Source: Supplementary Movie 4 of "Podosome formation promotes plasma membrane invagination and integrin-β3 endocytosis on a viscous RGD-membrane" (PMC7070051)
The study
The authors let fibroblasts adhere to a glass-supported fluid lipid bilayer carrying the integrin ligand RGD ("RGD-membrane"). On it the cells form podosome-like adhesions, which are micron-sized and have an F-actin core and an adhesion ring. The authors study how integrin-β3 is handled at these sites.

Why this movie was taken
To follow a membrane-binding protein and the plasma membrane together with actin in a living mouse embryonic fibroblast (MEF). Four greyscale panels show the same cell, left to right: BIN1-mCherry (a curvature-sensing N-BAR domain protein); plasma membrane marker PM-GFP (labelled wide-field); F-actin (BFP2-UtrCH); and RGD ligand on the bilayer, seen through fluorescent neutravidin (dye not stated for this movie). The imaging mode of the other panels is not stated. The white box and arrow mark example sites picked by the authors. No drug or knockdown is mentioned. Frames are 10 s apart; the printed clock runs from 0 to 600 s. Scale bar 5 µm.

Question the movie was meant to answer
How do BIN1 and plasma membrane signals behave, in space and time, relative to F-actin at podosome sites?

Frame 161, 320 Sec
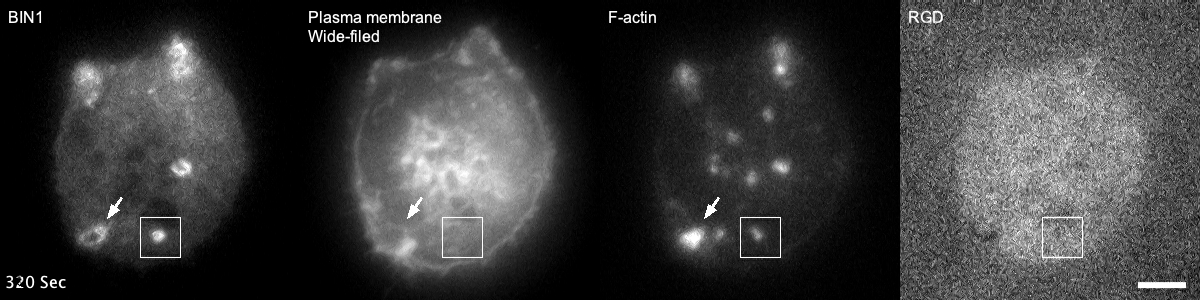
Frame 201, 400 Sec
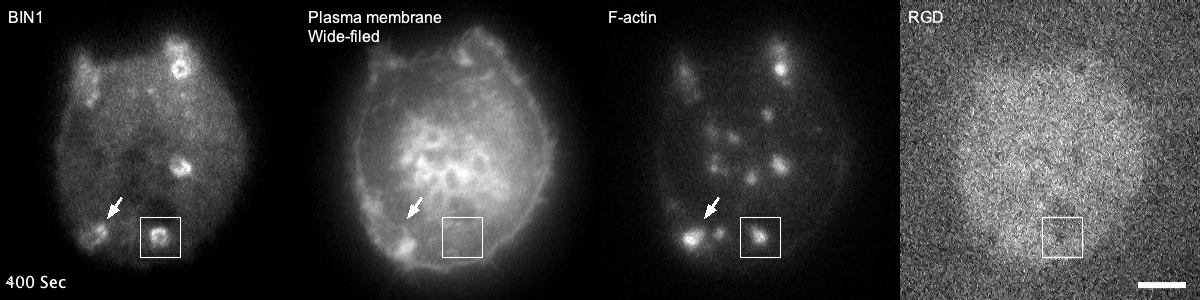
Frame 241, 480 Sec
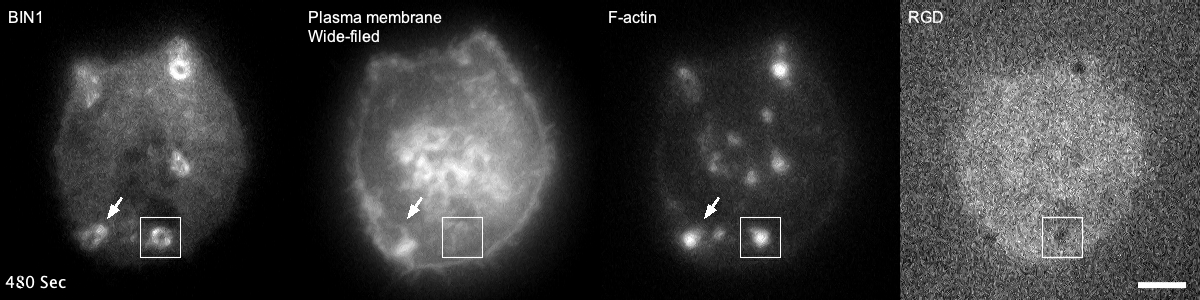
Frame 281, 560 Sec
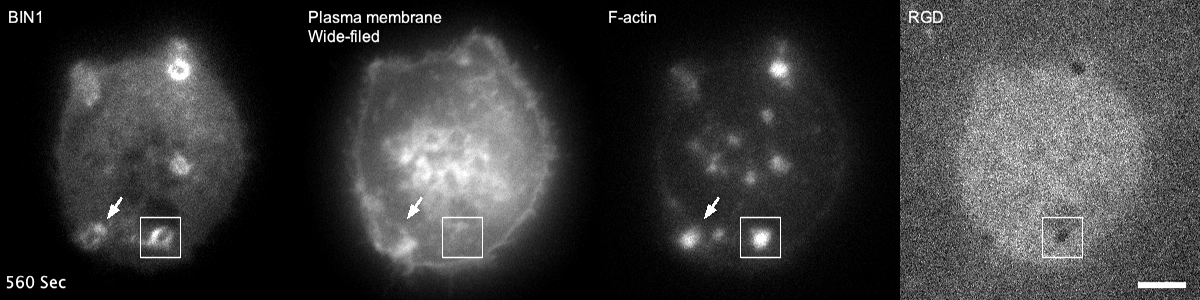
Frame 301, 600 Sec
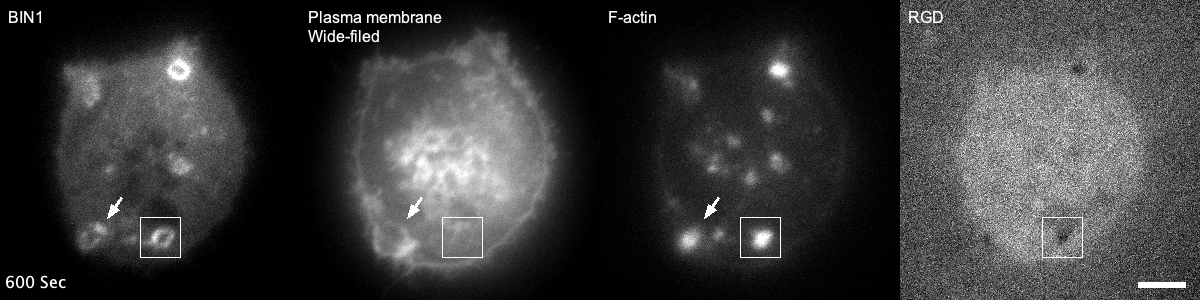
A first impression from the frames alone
Cores of similar late actin brightness differ strongly in ligand loss: the old arrowed core has only a faint RGD gap while the young boxed core has a deep hole. Seen: around 440-490 s the arrowed and boxed cores look broadly comparable in F-actin, yet the boxed RGD hole is distinct and the arrowed gap is faint. The arrowed site had a strong gap earlier, when its core was larger and saturated in the display. This limits the summary claim that RGD loss follows core actin. Inference: displacement may depend on protrusive force, core growth rate, tight BIN1-rim sealing or age rather than on actin amount. The pushing geometry may also differ at the cell edge. The round-core corner, whose gap began filling while actin was still strong, points the same way.

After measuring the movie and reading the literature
Old podosome's faint ligand gap: probably edge contrast
In the one pair of podosomes compared, the ligand level under both similarly bright actin cores is about the same; the older one probably looks less cleared because it sits at the rim of the cell's ligand-rich footprint, where one side is already dim.

What could not be tested comes first. This is one pair of podosomes in one cell. The old core is at the edge and the young one inside, so age and position are confounded. Force and height were not recorded, and the arrowed core's actin display is clipped for about 350 s.

Podosome cores push on the lipid bilayer and clear RGD-neutravidin beneath them. The first reader saw two cores of similar late actin but unequal ligand gaps, and proposed that force, growth, rim sealing or age sets the loss.

The actin match is real at 440-490 s: 232 against 223. The ligand mismatch is not. RGD under the arrowed core is 77, under the boxed core 85, lower at the arrow in 6 of 6 time points. Contrast against the mean surroundings is the same (difference -0.2±2.6). Changing the disk radius to 3 or 6 px does not reverse this.

The gap looks faint, I infer, because the arrowed adhesion straddles the border of the RGD-rich footprint. Its inner side reads 144, its outer side 101, close to bare bilayer, so only one side gives contrast. The boxed hole has brighter surroundings on both sides (119 and 135).

Several measurements go the other way. At 500-600 s core RGD is equal, yet the arrowed contrast is 14 levels shallower, though the boxed core is then brighter and mostly clipped. Against a curve from two assembling cores the arrowed core fits in absolute RGD (-3.0, SD 3.7) but is 7 levels shallow with mean surroundings and 24 shallow with the outer side alone. Two other sites leave the absolute curve by about 17 levels, in opposite directions. The baseline chosen at an edge partly decides the answer.

I also compared rising and falling phases at matched actin in three other movies. Eleven sites had a hole and a full cycle. Core RGD was higher on the fall in 7: 3 of 3 in Movie 1, 3 of 6 in Movie 2, 1 of 2 in Movie 3. Movie 1 supports the reader's hysteresis idea; the total does not differ from chance. In the main movie, the dissolving top-left core keeps to the assembly contrast curve. Hysteresis stays open in general but is not needed for this pair.

The source paper reports core RGD below background over an intact bilayer and RGD recovering as actin falls. Supp. Fig. 7d shows this cell with the arrowed site at the border. PMC6800454 plotted actin against RGD depletion for 161 podosomes, r=0.657, so scatter between podosomes is known. Nothing established is left as new. Edge contrast is likely the main cause (0.75).

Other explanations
1) Age or phase hysteresis (a dissolving core excludes less ligand per actin). For: Movie 1, 3 of 3 sites, core RGD higher on the fall (+2, +35, +20) and contrast lower; Movie 3 zone 1 +9, contrast -22; arrowed contrast 7 below the curve. Against: 4 of 11 hole sites go the other way, Movie 2 splits 3/6 with large changes both ways; top-left dissolves along the assembly contrast curve (+0.7, SD 2.6); arrowed absolute RGD is not raised at matched actin. About 0.13 for this pair; open in general.
2) Edge position truly weakens exclusion. For: outward drop small. Against: arrowed core RGD is below bare bilayer. About 0.08.
3) BIN1-rim sealing. For: BIN1 is lower at the arrow (about 89-99 vs 143-145 at 480-540 s). Against: no excess RGD is left to explain at matched actin. About 0.02.
4) Clipped actin makes the match unreadable: true before about 350 s at the arrow, and again for the boxed core after 500 s. About 0.02 as the whole explanation.

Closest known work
PMC6800454 (opened by passages): podosomes on RGD-DNA bilayers; actin intensity correlates with percent RGD depletion, r=0.657, N=161 podosomes in 23 cells, depletion proposed as a force proxy, bilayer not ruptured. Same: actin-linked exclusion with scatter between podosomes. Differs: static population scatter, no rising-versus-falling comparison seen in the passages read. PMC7070051 (source, opened): time course of RGD and actin and core depletion below background; differs in not comparing matched cores. PMC4846324 (not opened; abstract opening): integrin-beta3 clusters on RGD membranes recruit endocytic adaptors. What is left as new: nothing established; only the unresolved rise-versus-fall question.

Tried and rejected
Expected RGD from distance to the BIN1-mask edge: control spread was about 16 grey levels, so unusable as the reference; under it the two sites were still similar at 445 s (fractional drop 0.57 arrow, 0.46 box). Fixed disks at the arrow miss the drifting core and give a false refill to 104; tracked disks give about 80. Lags: RGD earlier than actin by 30-40 s at box, top-right and top-left, but the gain over zero lag was 0.02 or less; the arrowed -100 s is spoiled by saturation; not claimed. Pooled Movie 1 statistic returned nan and was replaced by the matched-actin test of a check. Bleaching: bare bilayer is stable, cell centre 158 to 146, too small. Not possible here: force, height, labelled lipid, unclipped source intensities, or more edge/interior pairs in this one-cell movie. Movies 5 and 6 not opened.

